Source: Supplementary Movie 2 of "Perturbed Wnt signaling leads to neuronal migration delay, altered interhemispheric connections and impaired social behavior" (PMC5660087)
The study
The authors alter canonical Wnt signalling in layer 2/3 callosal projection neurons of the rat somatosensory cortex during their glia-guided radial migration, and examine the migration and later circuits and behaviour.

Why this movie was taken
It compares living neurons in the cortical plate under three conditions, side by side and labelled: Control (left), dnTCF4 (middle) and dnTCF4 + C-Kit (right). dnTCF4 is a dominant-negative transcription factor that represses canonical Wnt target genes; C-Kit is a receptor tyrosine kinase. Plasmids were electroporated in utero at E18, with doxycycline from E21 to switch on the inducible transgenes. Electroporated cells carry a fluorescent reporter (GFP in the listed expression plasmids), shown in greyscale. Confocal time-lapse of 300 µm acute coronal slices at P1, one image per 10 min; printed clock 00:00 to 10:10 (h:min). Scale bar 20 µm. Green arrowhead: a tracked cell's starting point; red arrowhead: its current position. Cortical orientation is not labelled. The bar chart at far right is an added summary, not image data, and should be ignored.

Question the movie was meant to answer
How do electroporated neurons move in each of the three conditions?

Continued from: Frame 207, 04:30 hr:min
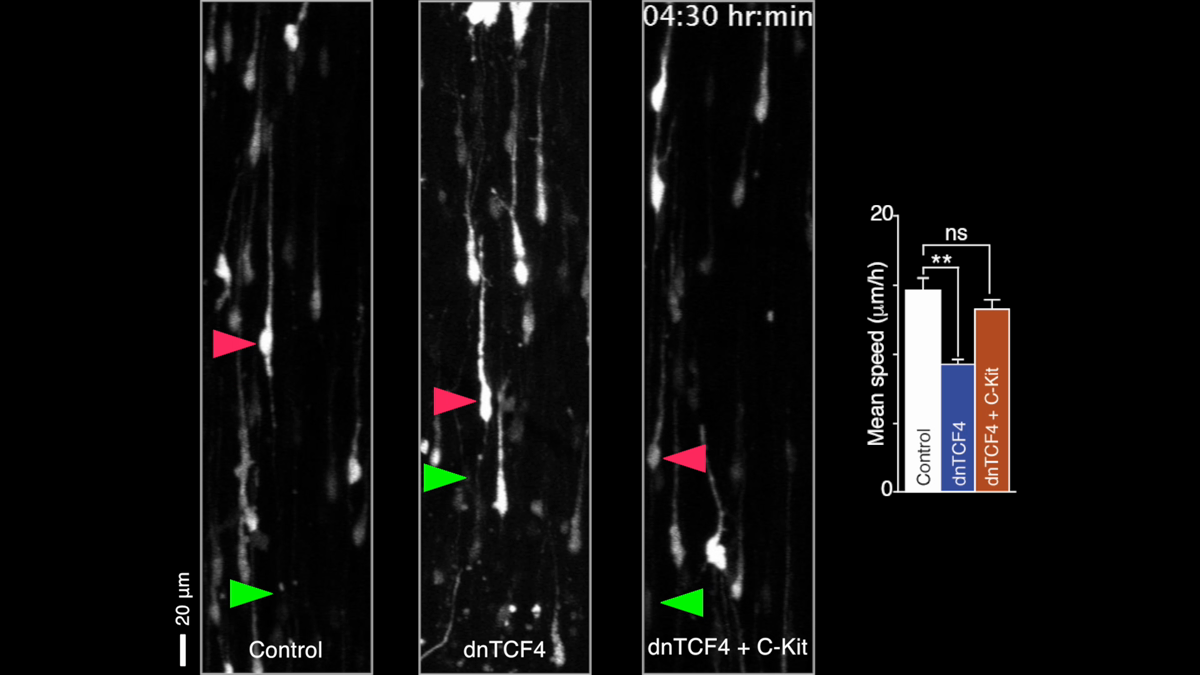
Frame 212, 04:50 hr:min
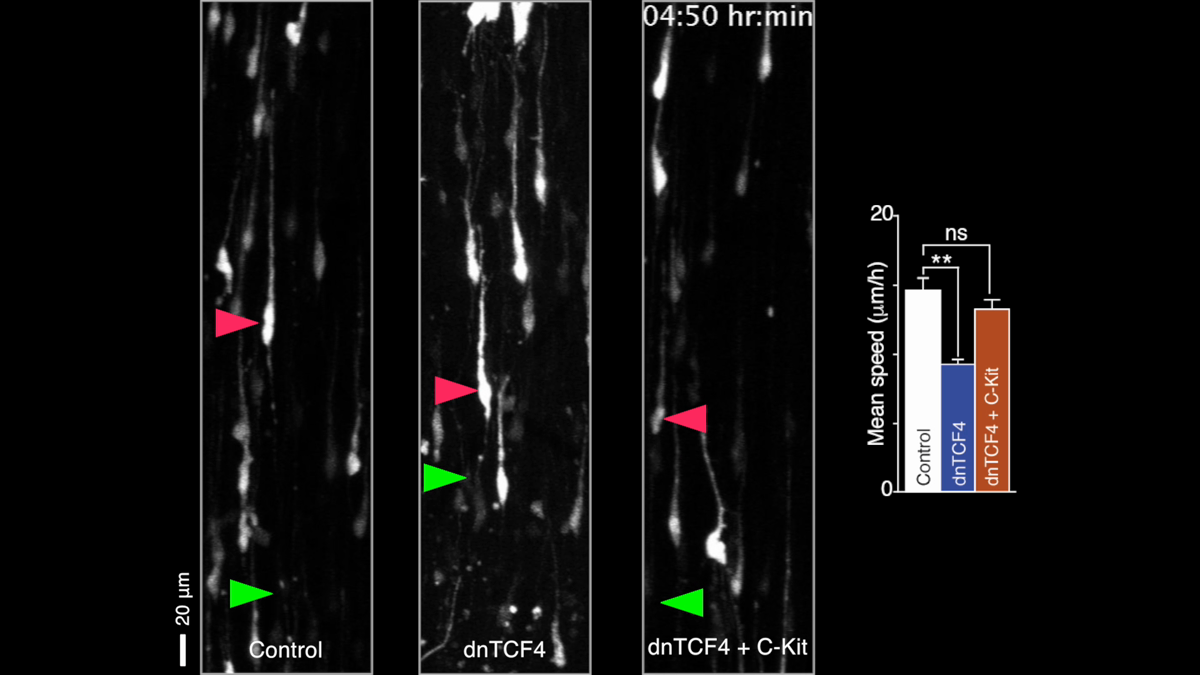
The tracked dnTCF4 neuron makes a real though partial advance while the C-Kit neuron makes its clearest nuclear step so far. The dnTCF4 soma gains about 9 µm: its widest part shifts forward mainly in the first ten minutes and its rear narrows into a tail, probably as the nucleus moves into the thick process base. This ends the long rest after its first jump, so the cell still steps under repression. The neuron behind it creeps forward by several micrometres, and another ahead advances about 12 µm. The stationary neighbour's side branch fades almost completely from view, supporting transient probing rather than stable branching, although loss of focus could contribute.

The tracked C-Kit soma gains about 24 µm, some 20 µm of it in the first ten minutes, then slows, as expected of a saltatory cycle. Bipolar neighbours move about 5–25 µm, and the irregular neuron stays almost in place.

The control soma moves about 12–13 µm, faster at first, and stretches and tapers into its process, probably as traction draws the nucleus forward.

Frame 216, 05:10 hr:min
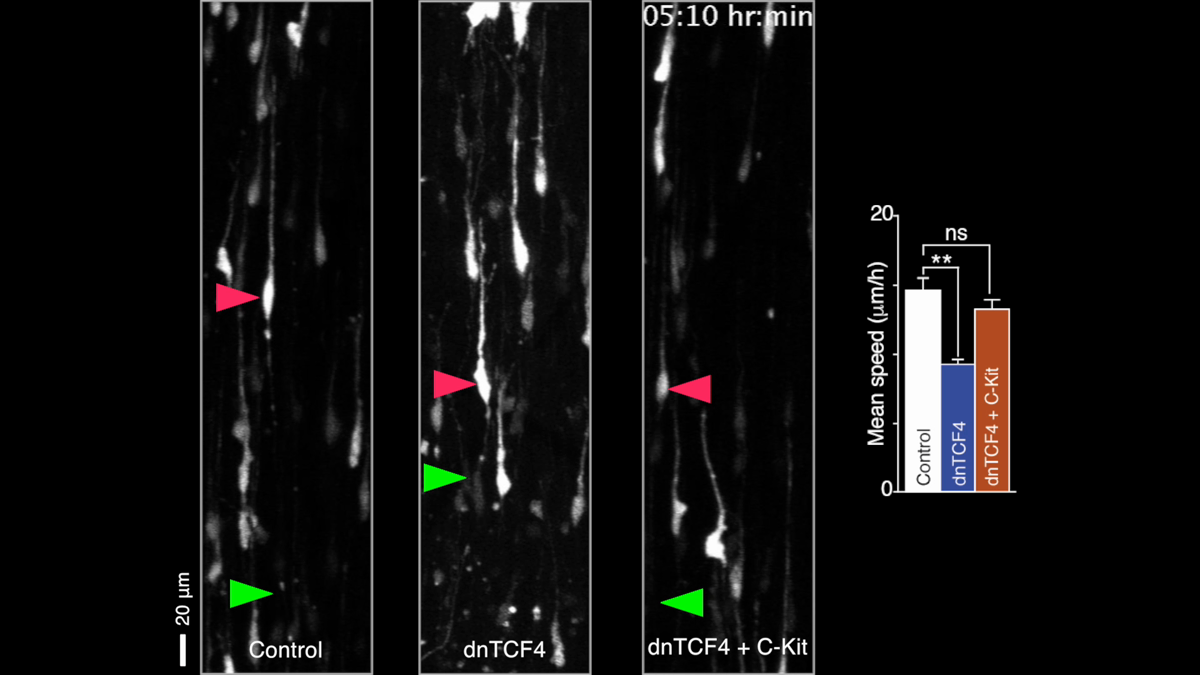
The control and C-Kit neurons both make productive nuclear advances, and two repressed neurons advance as well, more modestly. The control soma gains about 4–5 µm, then roughly 12 µm in the last ten minutes. It leaves a small bead on its thin trailing process, probably cytoplasm not yet drawn in after the nucleus moves.

The tracked C-Kit soma advances about 20 µm, faster in the second ten minutes. It stretches first, then compacts farther ahead, consistent with forward pull followed by rear retraction. The slowing after its last large step was therefore brief. Bipolar neighbours move about 8–17 µm, while the irregular neuron stays put.

The tracked dnTCF4 soma gains about 5–7 µm, broadening at its front, and its process tip extends a similar distance while keeping a short side twig. The bright neighbour that had been stationary, with a swelling ahead of its soma, now merges the two into one long teardrop and draws its rear forward about 6 µm. This is probably its nucleus entering the swelling, so a long-resting repressed cell can still begin the cycle. The neuron behind the tracked cell creeps only about 2 µm.

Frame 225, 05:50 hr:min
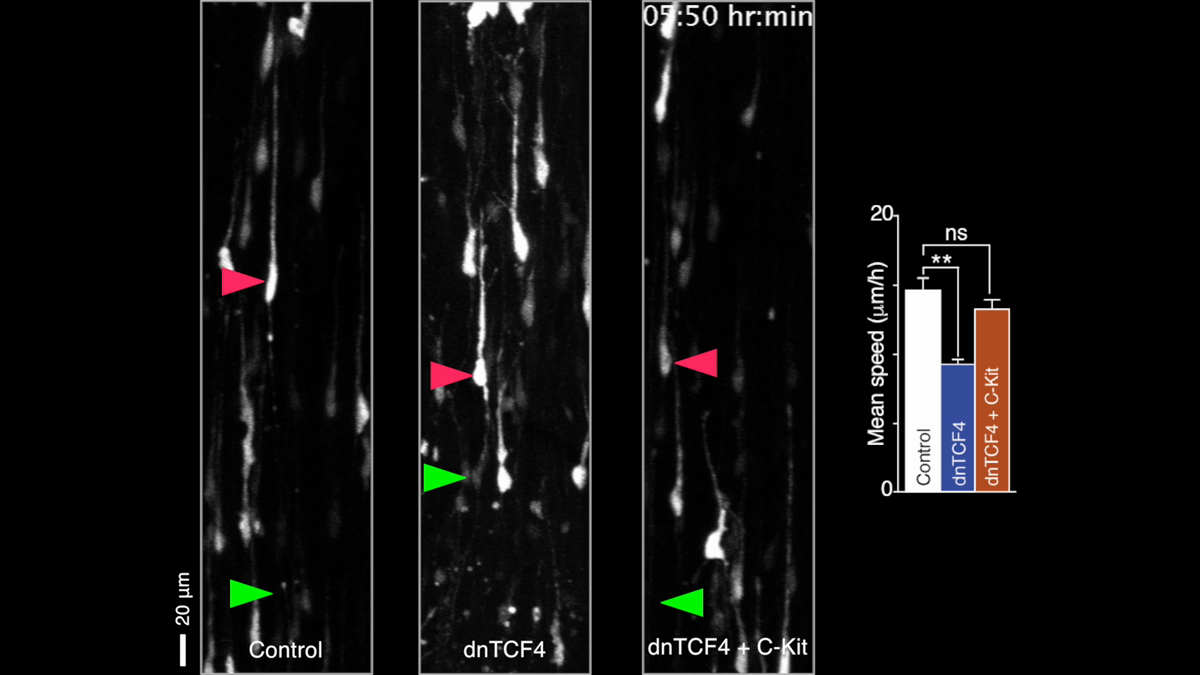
The three tracked neurons spend this interval in different parts of the migration cycle. The control neuron is in a slow phase, with its soma creeping about 9–10 µm in small steps. Its leading process becomes visible some 20 µm farther ahead, so it is probably extending before another nuclear advance. The trailing bead stays where it was as the soma moves off, so it now looks like material left on the trailing process rather than cytoplasm about to be drawn in. Several control neighbours advance about 20–34 µm.

The dnTCF4 soma gains only about 6 µm, mostly in the first 20 min, as its spindle compacts into a round body with a thin tail, consistent with rear contraction. It then stalls, and its process tip gains no clear ground. The bright neighbour that had begun to step completes it: its rear draws in about 7 µm, leaving a small remnant, and the cell then rests as a teardrop. Another soma farther back advances about 20 µm and rounds up, so stepping persists under repression.

With C-Kit added, the tracked soma advances about 15 µm, a little faster toward the end. Bipolar neighbours cover about 10–34 µm, while the irregular neuron remains in place.

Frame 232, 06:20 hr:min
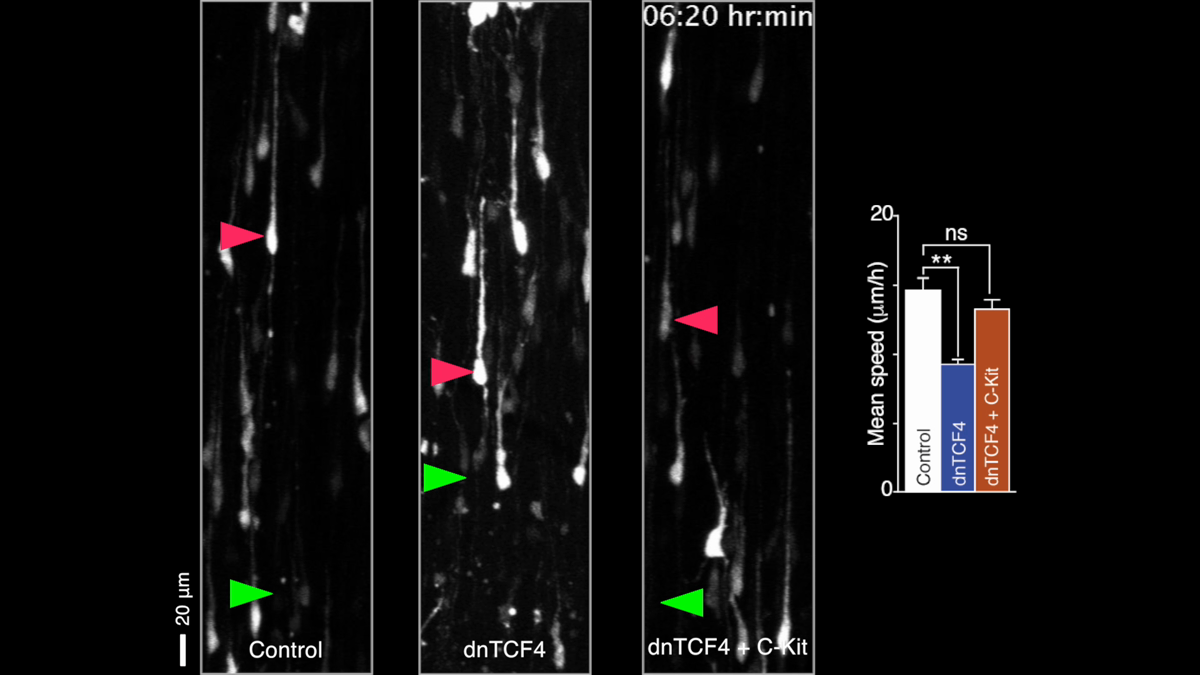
The control and C-Kit neurons turn their polarity into large soma advances, while the repressed neuron invests in its leading process and hardly moves its soma. The control soma gains about 28 µm, more than half of it in the first ten minutes while stretched, then compacts. Its slow phase, with the process extending, was therefore followed by the expected nuclear advance. The older trailing bead stays behind, supporting its reading as left-behind material.

The tracked dnTCF4 soma gains only 1–2 µm. The distal part of its process thickens and its tip advances several micrometres, as its short side twig disappears. This probably reflects consolidation of one main growth path, so outgrowth and pruning persist under repression without a matching nuclear step. Its bright neighbours gain about 4 µm or less.

With C-Kit added, the tracked soma advances roughly 20–25 µm over the half hour, and bipolar neighbours cover about 16–18 µm. The irregular neuron stays put as its front process appears to shorten, although dimming could contribute.

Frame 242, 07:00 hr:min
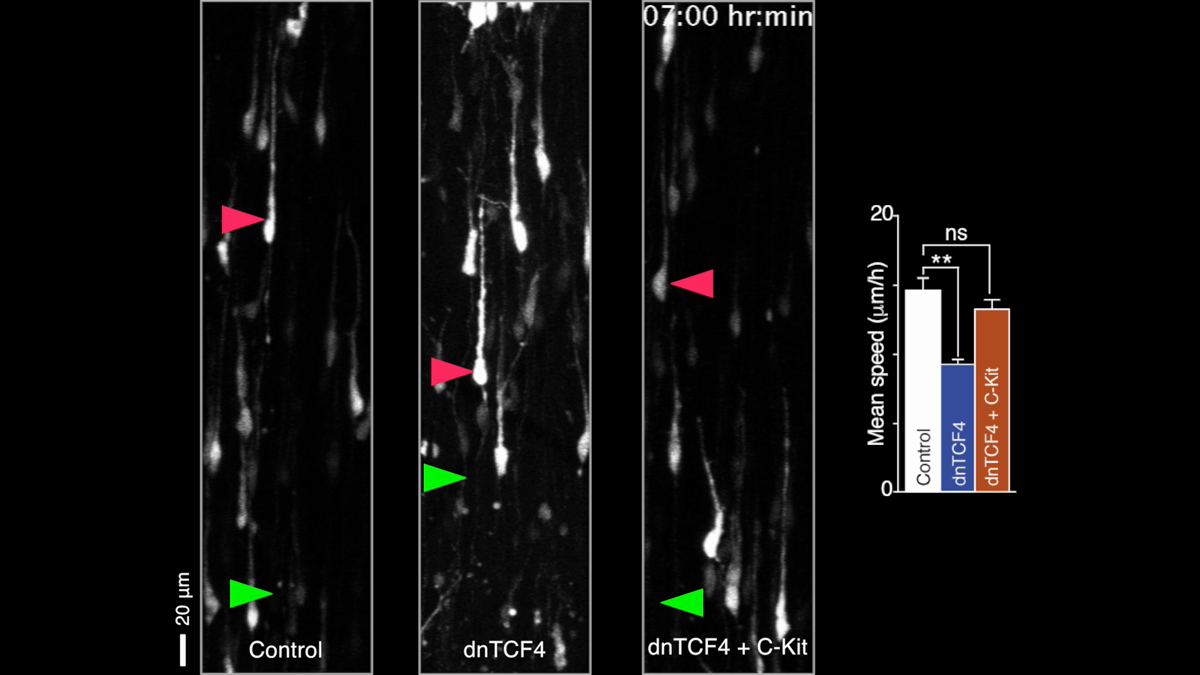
The repressed neurons show that nuclear translocation still works under dnTCF4, although the tracked cell stays completely at rest. Its soma gains no measurable ground over 40 min. A thin, curved branch now spans the gap between its process tip and the neighbouring leading process. It arises where that bright neighbour's earlier side branch did, so it is more probably the neighbour probing again than the tracked cell branching. The neuron behind the tracked cell starts with a swelling just ahead of its soma, then advances about 10 µm, mostly in the last ten minutes, merging the two into one teardrop. Another dnTCF4 soma jumps about 12 µm in one ten-minute step and leaves a remnant behind. The bright neighbours farther ahead barely move.

The control soma creeps only about 6–7 µm as the base of its process thickens, probably preparing another step; one control neighbour covers about 30 µm.

With C-Kit added, the tracked soma advances about 20 µm, mostly in the first 20 min, and compacts as it slows. Bipolar neighbours gain about 12–21 µm. The irregular neuron becomes more streamlined but hardly moves.

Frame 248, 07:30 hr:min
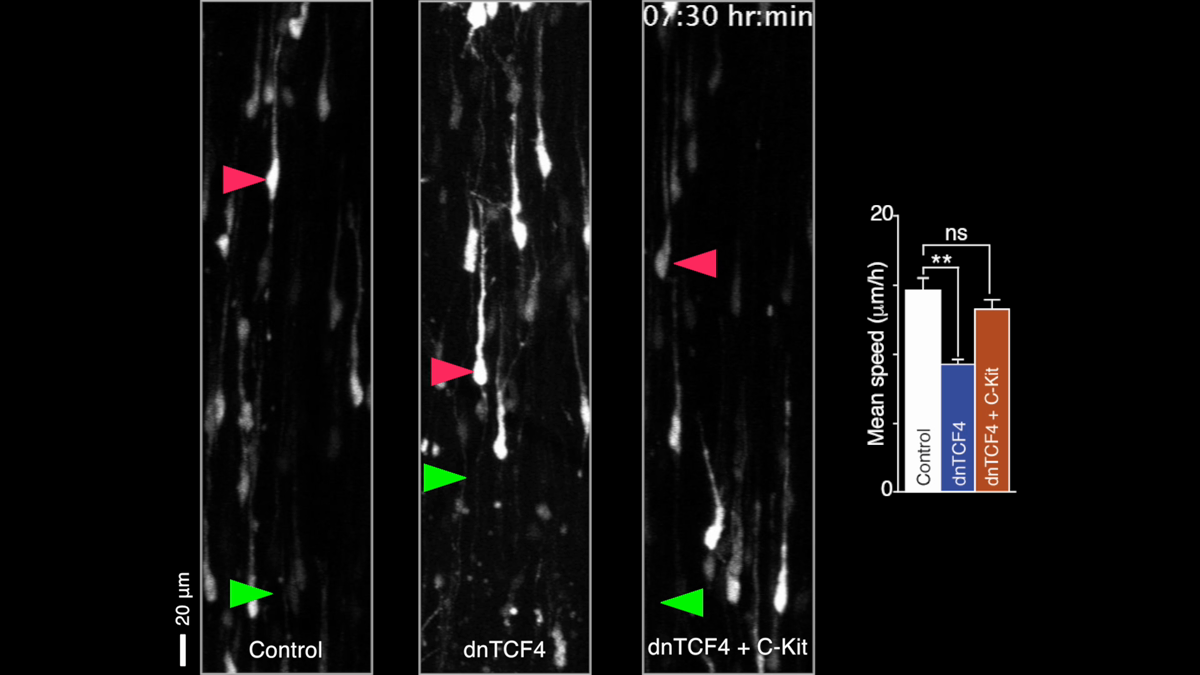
The control neuron's slow phase gives way to a full nuclear step, which supports reading the thickened process base as preparation. Its soma creeps about 5 µm and stretches, jumps about 17 µm as it compacts, then slows again and settles as a spindle with a thin trailing process. This is probably forward pull followed by rear retraction. Several control neighbours advance about 15–25 µm.

The tracked dnTCF4 soma still gains no ground. The fine branch crossing its process tip now runs on past it and traces back to the bright neighbour's leading process, so most of the exploration here belongs to that neighbour, although the tracked cell shows a brief side spur. The neighbour also forms a swelling just ahead of its soma without stepping into it. The neuron behind creeps about 5 µm, yet a cell at the panel's edge advances roughly 16 µm, so repression slows cells unevenly.

With C-Kit added, the tracked soma moves steadily, about 13 µm overall, and bipolar neighbours gain about 7–19 µm. The now streamlined irregular neuron creeps forward only about 5 µm.

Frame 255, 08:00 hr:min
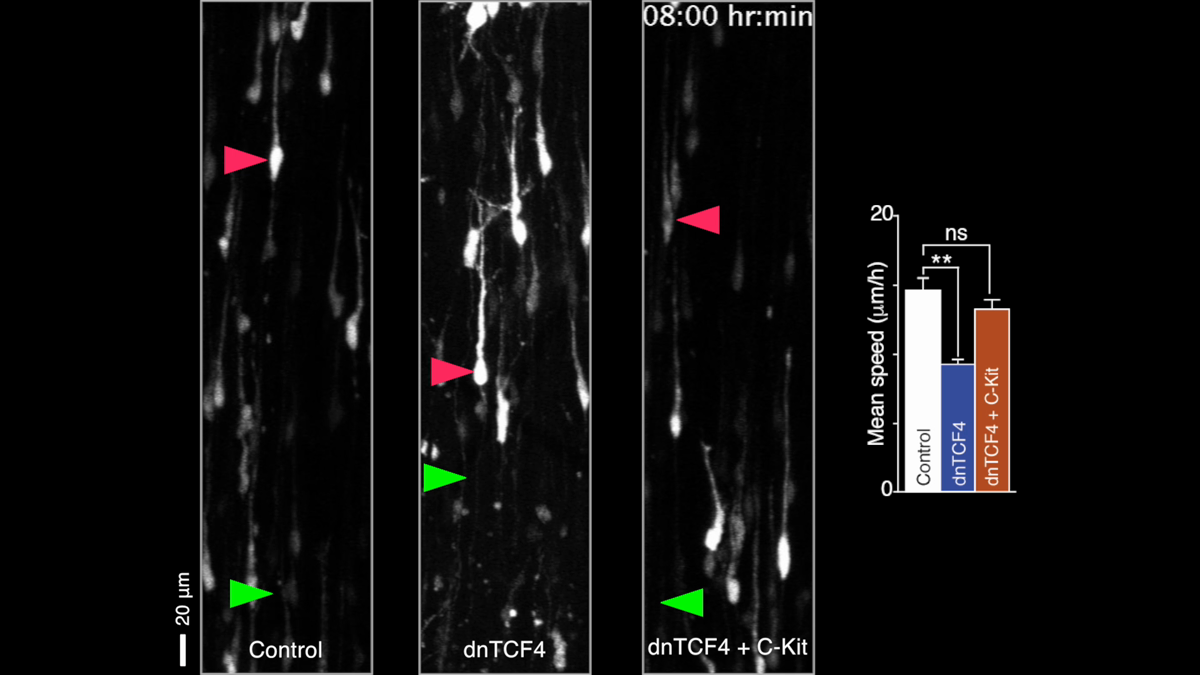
A repressed neuron turns off the radial axis while the tracked dnTCF4 neuron beside it remains anchored. The blunt, nearly stationary soma next to the tracked process sends out an oblique process from its front corner. This is first clear at 07:50 as a thin line reaching the bright neighbour's leading process, and is thicker by 08:00. It probably marks a loss of radial orientation or early dendrite-like growth; crossing with the neighbour's own fine branch complicates its far end. The tracked soma gains no measurable ground. The neuron behind it does step: its rounded rear holds for ten minutes, then advances about 9 µm as the teardrop becomes a rod, probably as the nucleus is squeezed into the process.

The control soma advances about 12 µm, mostly in the first 20 min, then slows and becomes a compact spindle. One control neighbour covers roughly 35 µm.

With C-Kit added, the tracked soma travels about 27 µm, elongating under probable sustained traction. One bipolar neighbour gains about 20 µm. The irregular neuron stays put as its front process loses visible length, probably by retraction, so its earlier streamlining has not led to sustained locomotion.

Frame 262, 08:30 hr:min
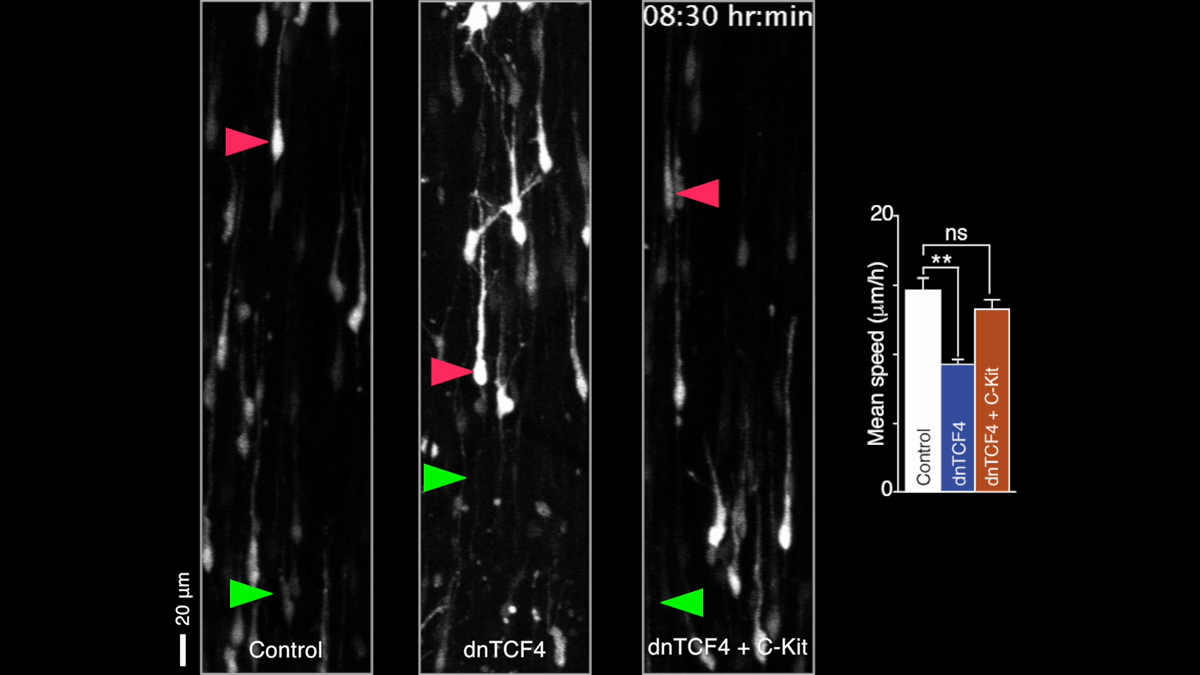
The neurons with C-Kit added show an unusually clear preparation-and-jump cycle. One bipolar cell moves only about 4 µm in 20 min while a swelling lengthens ahead of its soma. In the last ten minutes its soma jumps about 18 µm into that swelling, leaving a small bead behind. This is probably the nucleus following forward cytoplasm as the rear detaches. The tracked C-Kit soma travels about 17 µm more evenly, and the irregular neuron creeps while extending a side twig.

The control soma gains about 12 µm, over half in the last ten minutes.

The tracked dnTCF4 soma stays at rest. Beside its process, the oblique process of the adjacent blunt soma becomes stout within 30 min. A line of process continues beyond the bright neighbour's leading process to the next soma, probably the same outgrowth, although overlap hides the join. That cell is thus building a strong process across the radial axis while its rear draws in only about 4 µm. The dnTCF4 neuron behind shortens from rod to blunt wedge as its rear draws in about 15 µm, then pauses with several fine front processes: it steps, but returns to probing.

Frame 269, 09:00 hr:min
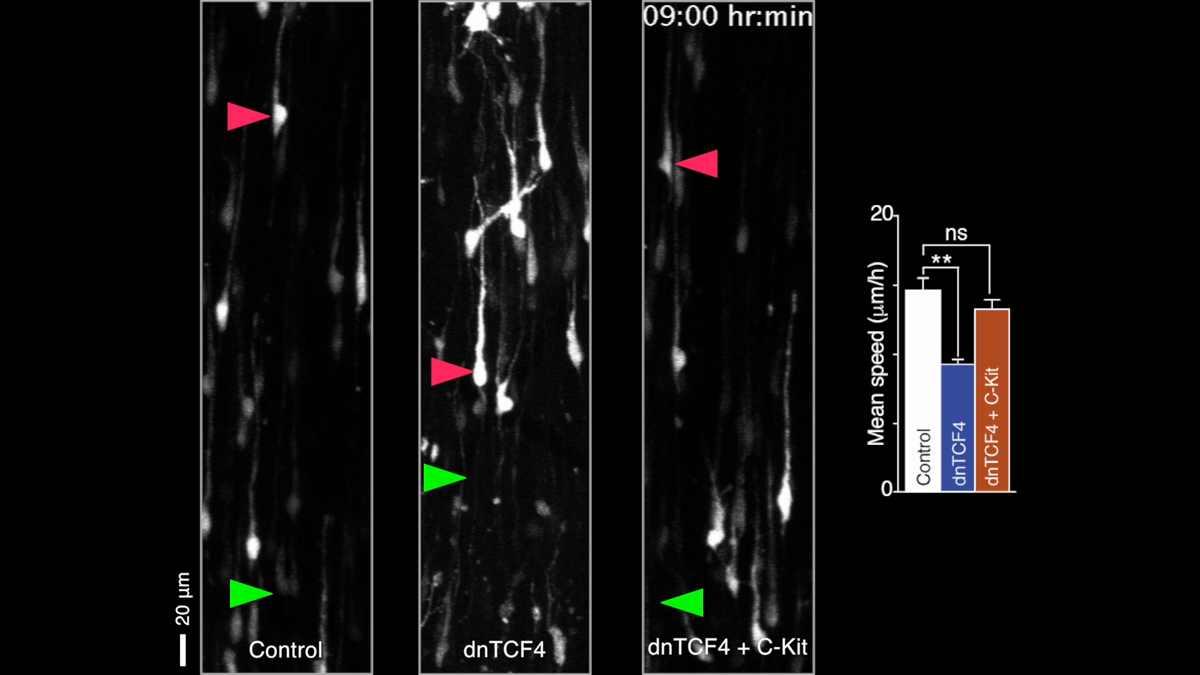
Neurons in the control and C-Kit slices complete further stretch-then-compact cycles, while the tracked dnTCF4 neuron stays at rest and its neighbour reorients. The control soma advances about 16 µm, stretched at first, then shortening into a rounded wedge and slowing, probably as its rear is drawn in after traction. Control neighbours gain about 15–20 µm.

With C-Kit added, the tracked soma travels about 19 µm, roughly half in the last ten minutes as its long spindle compacts. The neuron that left a bead behind repeats its cycle: a new swelling forms ahead of the soma, which reaches it and rounds up about 20 µm farther on while the bead stays put. The irregular neuron loses its side twig without advancing, so that twig was exploratory.

The tracked dnTCF4 soma gains nothing, although its process tip appears to lengthen by several micrometres. The blunt soma beside its process tapers into the stout oblique process as its rear draws in about 5 µm, so the oblique process now looks like that cell's main one. The wedge-shaped neuron behind also rests, yet a dnTCF4 cell at the panel's edge advances about 15–20 µm, so repressed neurons remain able to move but do so unevenly.

